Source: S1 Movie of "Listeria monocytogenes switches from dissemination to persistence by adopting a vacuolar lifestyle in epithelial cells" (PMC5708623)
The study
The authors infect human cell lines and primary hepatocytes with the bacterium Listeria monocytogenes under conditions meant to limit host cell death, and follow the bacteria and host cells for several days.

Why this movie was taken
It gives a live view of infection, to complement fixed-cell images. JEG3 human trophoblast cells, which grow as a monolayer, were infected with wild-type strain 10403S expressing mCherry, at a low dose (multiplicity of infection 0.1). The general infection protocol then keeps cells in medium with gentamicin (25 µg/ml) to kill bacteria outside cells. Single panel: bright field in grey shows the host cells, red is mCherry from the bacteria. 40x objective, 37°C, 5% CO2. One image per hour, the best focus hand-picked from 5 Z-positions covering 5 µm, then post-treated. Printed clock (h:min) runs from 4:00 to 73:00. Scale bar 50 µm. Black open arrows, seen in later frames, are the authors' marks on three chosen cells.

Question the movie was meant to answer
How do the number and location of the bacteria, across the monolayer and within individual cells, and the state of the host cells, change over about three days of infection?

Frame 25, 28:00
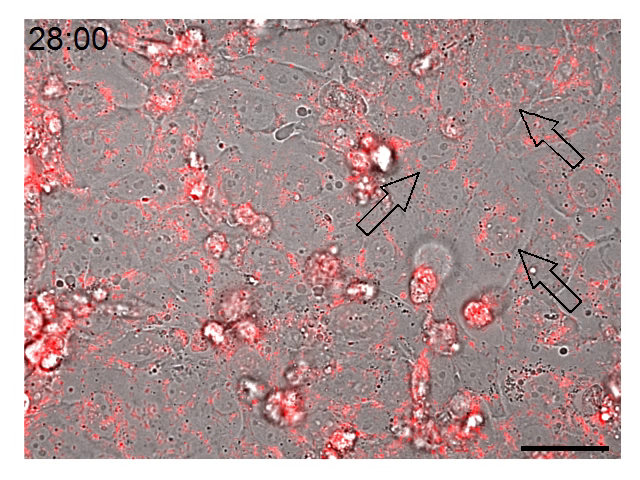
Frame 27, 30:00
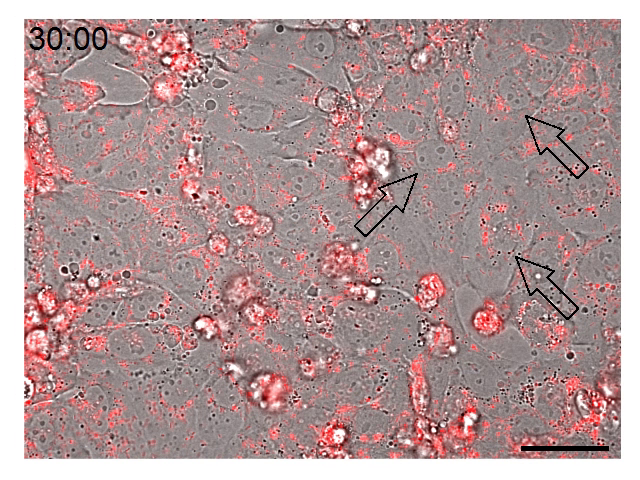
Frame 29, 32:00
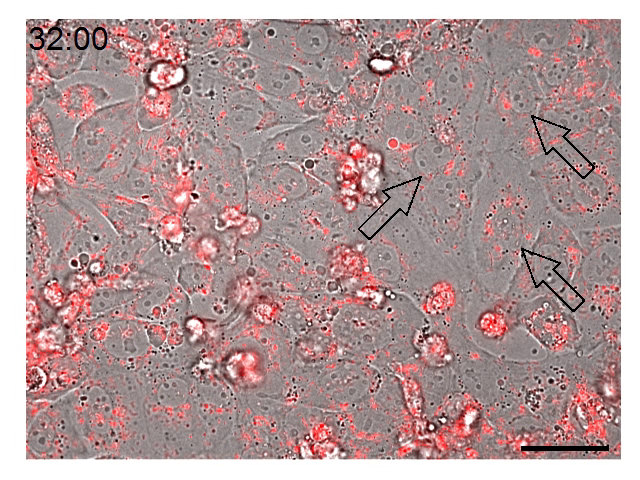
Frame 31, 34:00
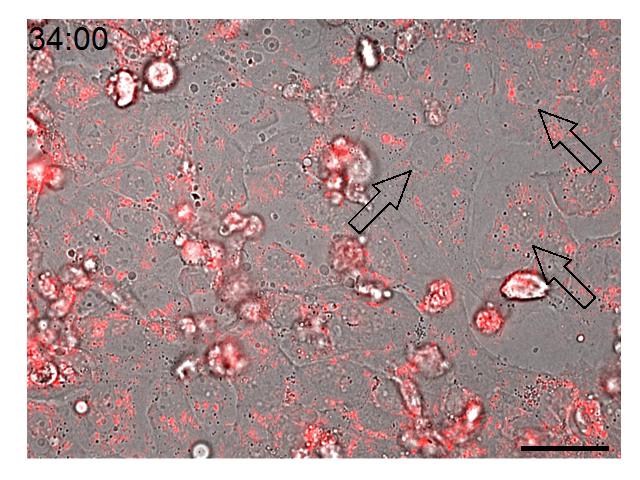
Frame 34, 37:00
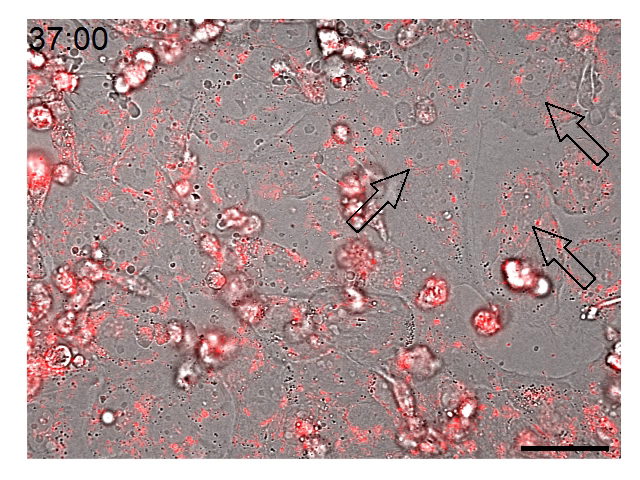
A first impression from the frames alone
Marked survivors lose bacteria without any visible division of their own. Frames: in every sampled frame from 28 to 73 h the marked cells stay flat and single, with no rounding or paired daughters seen, while mCherry in that part of the sheet falls from about 27% to about 7% coverage (notes). Knowledge: JEG3 cells normally proliferate and round up to divide, so about 45 h offers time for at least one division. Inference: dilution by host division, which my summary left open, is a weaker explanation for these cells. Killing, loss of mCherry or confinement in vacuoles is more likely, and long-infected survivors may be arrested in the cell cycle. Limits: a short mitosis could fall between hourly frames, the authors chose these cells, and the sheet is not identical to the cells.

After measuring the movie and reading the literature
Marked infected cells lose bacterial signal without visibly dividing
Three infected placental cells picked out by the authors stay flat with one nucleus each for 45 hours while the bacterial glow in and around them falls about two- to five-fold, so sharing bacteria between daughter cells is an unlikely cause in these three; why they do not divide is untested.

What cannot be tested here comes first: there is no uninfected movie, no cell-cycle marker and no marker of bacterial death or vacuoles. Arrest by infection and killing both remain untested.

What is seen: three of three author-marked JEG3 cells stay flat with one nucleus over all 46 hourly frames from 28 to 73 h. The upper cell is briefly blurred and later cut by the image edge; the lower nucleus is masked for some hours. A bright lobed body beside the lower arrow looks like a division but is separate material that leaves.

Red signal falls around all three, by amounts that depend on window and threshold: 2.2-5.3x, 1.6-4.6x and 1.5-2.4x. A two-fold fall would fit one division, so size alone does not exclude dilution; the absence of a sister nucleus does the work. Clustering beside the nucleus is clear by measurement only in the left cell. The dead red ball I used as a brightness control is saturated, and its saturated share drops from 32% to 9.5%, so some dimming cannot be excluded.

Would divisions show up? Six short-lived mitosis-like events are visible in frames 3-11. Among all 55 detector candidates from frame 25 on, none is a clean division, but over half are focus jumps and the late field is crowded. This is not a division rate.

The source paper supports weak dilution at population level. Culturable bacteria per cell drop roughly eight-fold (Fig 2A) to thirty-fold (S3E) between 24 and 72 h while cell number is roughly flat (S3A). A quarter of vacuolar bacteria look degraded. Loss or dimming of dispersed bacteria within undivided cells, with less re-supply from neighbours, fits best.

Arrest by infection is the weak part of the reader's inference. Cells were seeded at 90-100% confluence. Live cells at 72 h are about 80% of uninfected (Fig 7A), leaving little room for a large growth deficit, though uninfected sheets look denser (S3D). Infected cells, wild type included, are imaged in mitosis (Fig 3G; mutant in S9).

The paper reports the arrowed cells, decline and confinement, not their lack of division. Mitotic delay by Listeria is known (PMC7354435). What is left is small: these three example survivors do not illustrate inheritance at host division.

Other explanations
1. Mitosis hidden between frames. For: nuclear envelope breakdown to anaphase is 39 min in uninfected and 56 min in infected Caco-2 (PMC7354435); a two-fold fall fits one division in size. Against: no sister nucleus afterwards in 3 of 3. Likelihood 0.06.
2. Bleaching, dimming or focus as main cause. For: saturated share of the control ball falls; hand-picked focus. Against: steady background, bright clusters remain, separate CFU decline. Main cause 0.15; contributor likely.
3. Export or less re-supply from neighbours. For: sheet-wide fall; left-cell ratio shrinks in a tight disc. Not separable here; contributor 0.35.
4. Infection-driven arrest as reason for no division. For: 6 early events, 0 among 55 later candidates; Listeria delays mitosis. Against: Fig 7A gives about 80% live cells relative to uninfected at 72 h in 25 µg/ml gentamicin, so no large growth deficit; infected mitotic cells in Fig 3G and S9; crowded late field. Likelihood 0.12.
5. Confluence-limited slowing or selection of quiet cells. For: 90-100% confluent seeding, author choice. Against: S3D uninfected sheet is denser at 72 h. Likelihood 0.6.

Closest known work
Nearest: PMC5708623 (source, opened): same cells, confinement and decline; it does not state non-division and instead shows infected mitotic cells. PMC7354435 (opened in passages): Listeria delays mitotic exit and cites a longer host cycle, in Caco-2 and Jeg-3, hours-long and at higher dose; delay, not long-term non-division. Left as new: only that 3 of 3 author-marked survivors show no division over 45 h while signal falls. PMC5962784 (opened in passages, review): vacuoles segregate in dividing cells. PMC7580998 (opened in passages): replicating entry vacuoles, distinct from late vacuoles. PMC13082608 (opened in passages): persistence screen; passages returned do not treat host division. PMC4207825 and PMC4936369: search results only (host DNA breaks; Salmonella blocking cytokinesis).

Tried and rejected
Brightness-based search for rounded cells: mostly debris, misses early low-contrast events. Transient-texture detector: recovers early events but over half of late hits are focus jumps; not used for a rate. My first claim that the fall needs more than two divisions was dropped: it holds only for wide discs in two cells. My first claim that the red ball rules out bleaching was dropped because it is saturated and its saturated share falls. Ball values after frame 58 may be another body. Bright body by the lower arrow rejected as a division.

